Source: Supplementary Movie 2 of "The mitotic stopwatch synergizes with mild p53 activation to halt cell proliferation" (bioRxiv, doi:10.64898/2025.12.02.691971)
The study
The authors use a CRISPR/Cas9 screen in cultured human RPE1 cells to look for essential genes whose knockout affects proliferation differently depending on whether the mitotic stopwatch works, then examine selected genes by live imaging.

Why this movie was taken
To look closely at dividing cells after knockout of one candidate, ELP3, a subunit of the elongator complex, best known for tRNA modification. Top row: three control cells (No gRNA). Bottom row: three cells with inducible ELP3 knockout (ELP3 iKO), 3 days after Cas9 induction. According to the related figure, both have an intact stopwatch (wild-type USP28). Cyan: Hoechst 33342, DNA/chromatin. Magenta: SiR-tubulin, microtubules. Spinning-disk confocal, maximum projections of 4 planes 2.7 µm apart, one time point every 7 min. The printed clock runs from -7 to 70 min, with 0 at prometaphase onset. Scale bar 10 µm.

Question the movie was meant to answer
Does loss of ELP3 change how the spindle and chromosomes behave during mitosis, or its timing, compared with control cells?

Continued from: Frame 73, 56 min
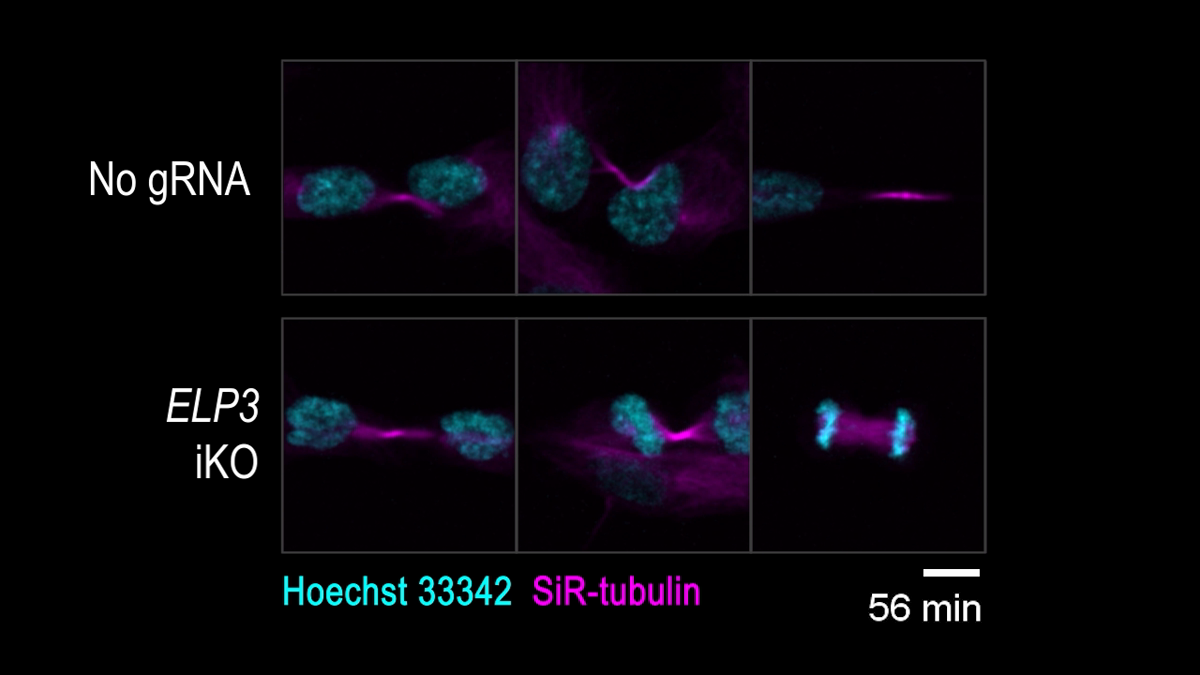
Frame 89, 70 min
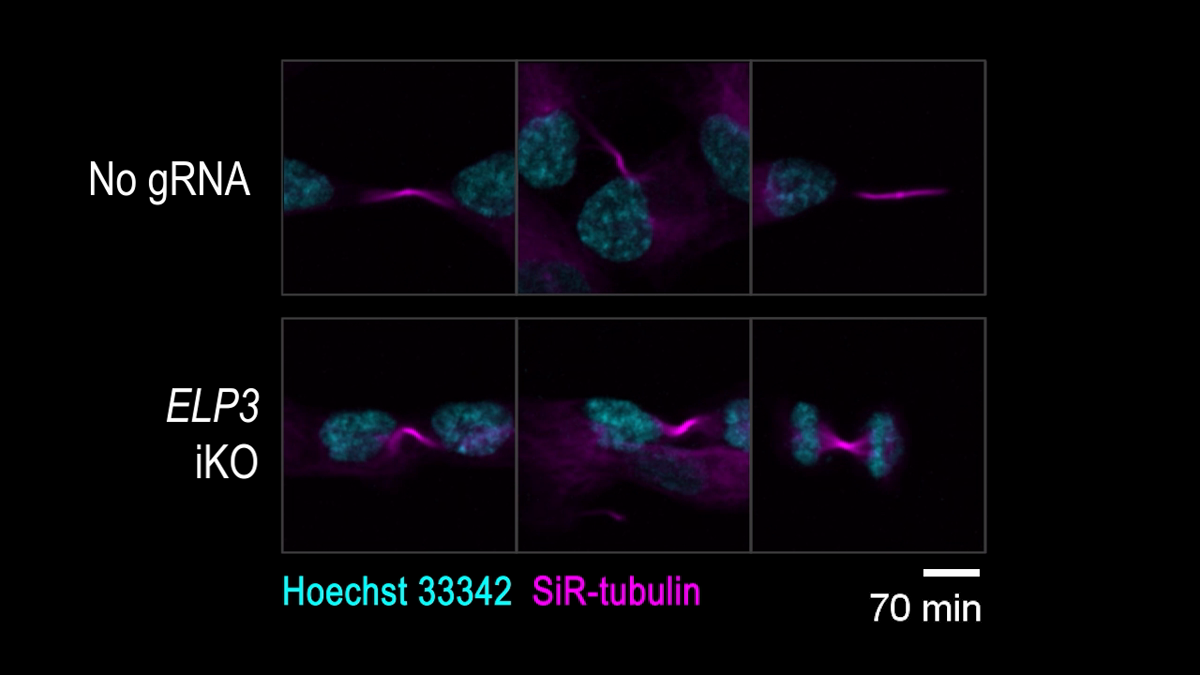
The third ELP3-depleted cell has now gone from late anaphase into telophase, completing division in outline. Its broad central spindle had been squeezed into an hourglass by 63 min, presumably by the actomyosin furrow, and is now narrower still. Furrowing itself was not clearly slow: this cell was caught earlier in anaphase than the others, with chromatids only 7 µm apart at 49 min, and from a broad late-anaphase midzone it narrowed in one frame, as the second control did. Nuclear reformation does seem slower. Its chromatin has dimmed as it decondenses, but each mass still covers only about 48 µm², 14 min after late anaphase, whereas the second control's had reached about 75 to 100 µm² at the comparable stage. Slow decondensation or envelope growth, or simply smaller nuclei, could explain this in one cell.

The first knockout daughters have drawn closer, buckling their bridge, whereas the first control pair has kept moving apart, probably by respreading and migration. The cleft in the knockout nucleus has become shallower, favouring normal reformation. No bridge has clearly been cut.

Overall, ELP3 loss accompanies slower, variable chromosome alignment and anaphase onset in these cells, with two poles and no clear missegregation. Three cells per genotype cannot show whether tRNA modification or microtubules are responsible, or whether daughters arrest.

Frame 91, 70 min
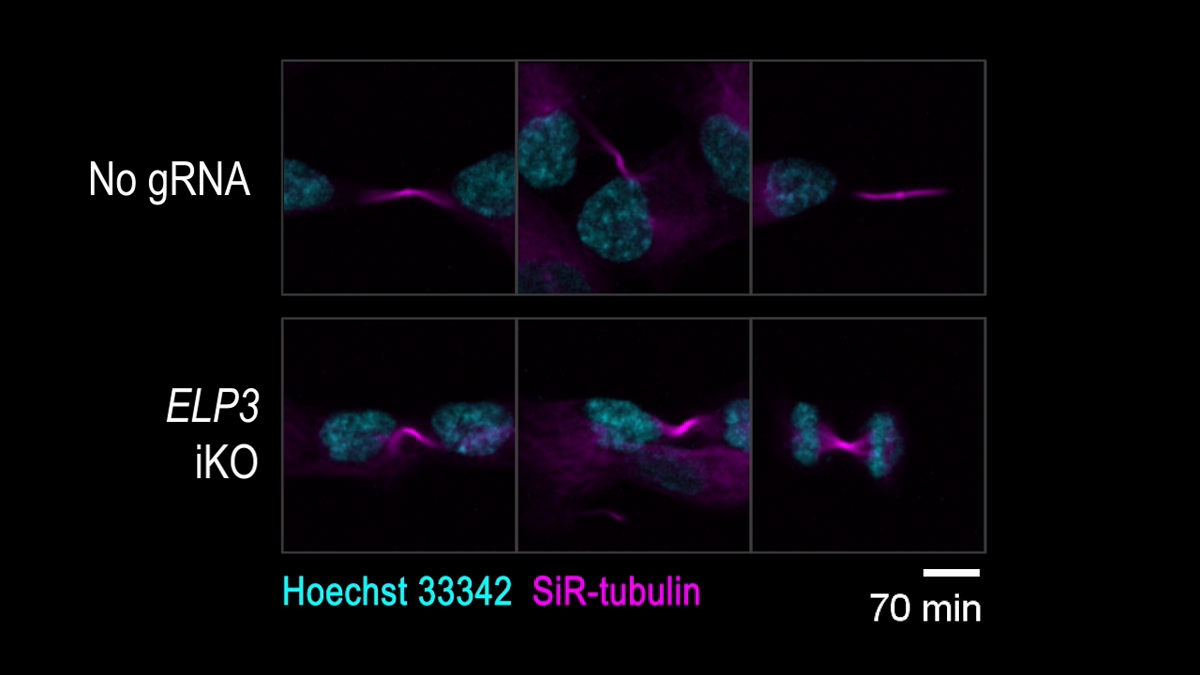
No biological time has passed: the clock still reads 70 min, and the nuclei and microtubule bridges are unchanged, so this is the last time point held on screen. The stillness therefore does not mean that the cells have paused or arrested.

The movie ends with the genotypes at different stages. Control daughters have rounded, interphase-like nuclei and thin bridges, the first two ELP3-depleted pairs are close behind, and the third is still in telophase with compact chromatin and a pinched central spindle. That spread fits the variable delay before anaphase, plus perhaps a slightly slow exit in the third cell. Abscission and the daughters' fate lie beyond this recording, so whether such delays engage the stopwatch remains open; longer lineage tracking, with and without USP28, would be needed to test it.

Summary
A dividing RPE1 cell replaces its interphase microtubules with a bipolar spindle. The checkpoint delays anaphase until kinetochores attach, and the spindle midzone and furrow then divide the cell. All six cells began in prophase at -7 min and showed prometaphase arrays with two poles at 0 min. Control cells aligned most chromosomes by 14 min and entered anaphase between 14 and 21 min. By 28 to 35 min their midzones had narrowed to bridges, and by 49 min their nuclei were smooth ovals.

ELP3-depleted cells followed the same sequence more slowly. The first had a plate by 14 min, as narrow as the controls', but entered anaphase only at 21 to 28 min. The second still had a chromosome ring at 14 min, formed a plate by 21 to 28 min and entered at 28 to 35 min. The third, with scattered chromosomes and a short spindle, gathered a plate between 28 and 35 min, entered at 42 to 49 min and was in telophase at 70 min. No clear missegregation or bridge severing was seen.

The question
The movie answers partly. In these examples, ELP3 loss accompanies a later, variable anaphase onset, by about one to four frames, and slower chromosome alignment in two of three cells. The 14 min frame shows the alignment difference; the 35 and 49 min frames show the third knockout cell in metaphase, then early anaphase, while control daughters reform nuclei. Spindles stay bipolar and segregation looks clean. All three knockout cells also kept a plate for at least two successive time points, which suggests that metaphase is held as well as reached late; one control did so too (7 and 14 min), so for the first two cells the hold is near the sampling limit. Three other controls of the same study, filmed without the tubulin dye, entered anaphase at 15 to 20 min, so the control timing here looks typical. Three chosen cells per genotype cannot establish frequency, effect size or mechanism, and no daughter was followed long enough to show whether the stopwatch acted.

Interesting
1. The slowest ELP3-depleted cell's spindle grew only from about 9 µm at 0 min to 11 µm at 21 to 42 min, against 13 to 14 µm in controls at 14 min, although its rounded body (about 19 µm) was close to that of the third control. Purified fly Elongator speeds microtubule growth, but binds tubulin without polyglutamylation poorly [PMC11876699], so a direct effect in RPE1 is uncertain; weaker Eg5 sliding is another option. Confidence is low because of tilt; 3D pole tracking, EB3 comets and rescue with wild-type or catalytically dead ELP3 would test it.

2. The first knockout cell waited in apparent metaphase at 14 and 21 min. Weak attachments or slow APC/C activation could hold it there. I am confident of the wait but not its cause, and it is near the sampling limit. Mad2 and cyclin B1 reporters, with Mps1 inhibition, would separate these.

3. The third knockout cell was already round in prophase, and its chromatin later expanded more slowly than in the controls, while its furrow closed at a similar pace. It may have had weaker adhesion, altered Cdk1 timing or stronger ELP3 loss. Confidence is low with one cell; faster imaging with adhesion and nuclear-import reporters, plus single-cell ELP3 staining, could tell.

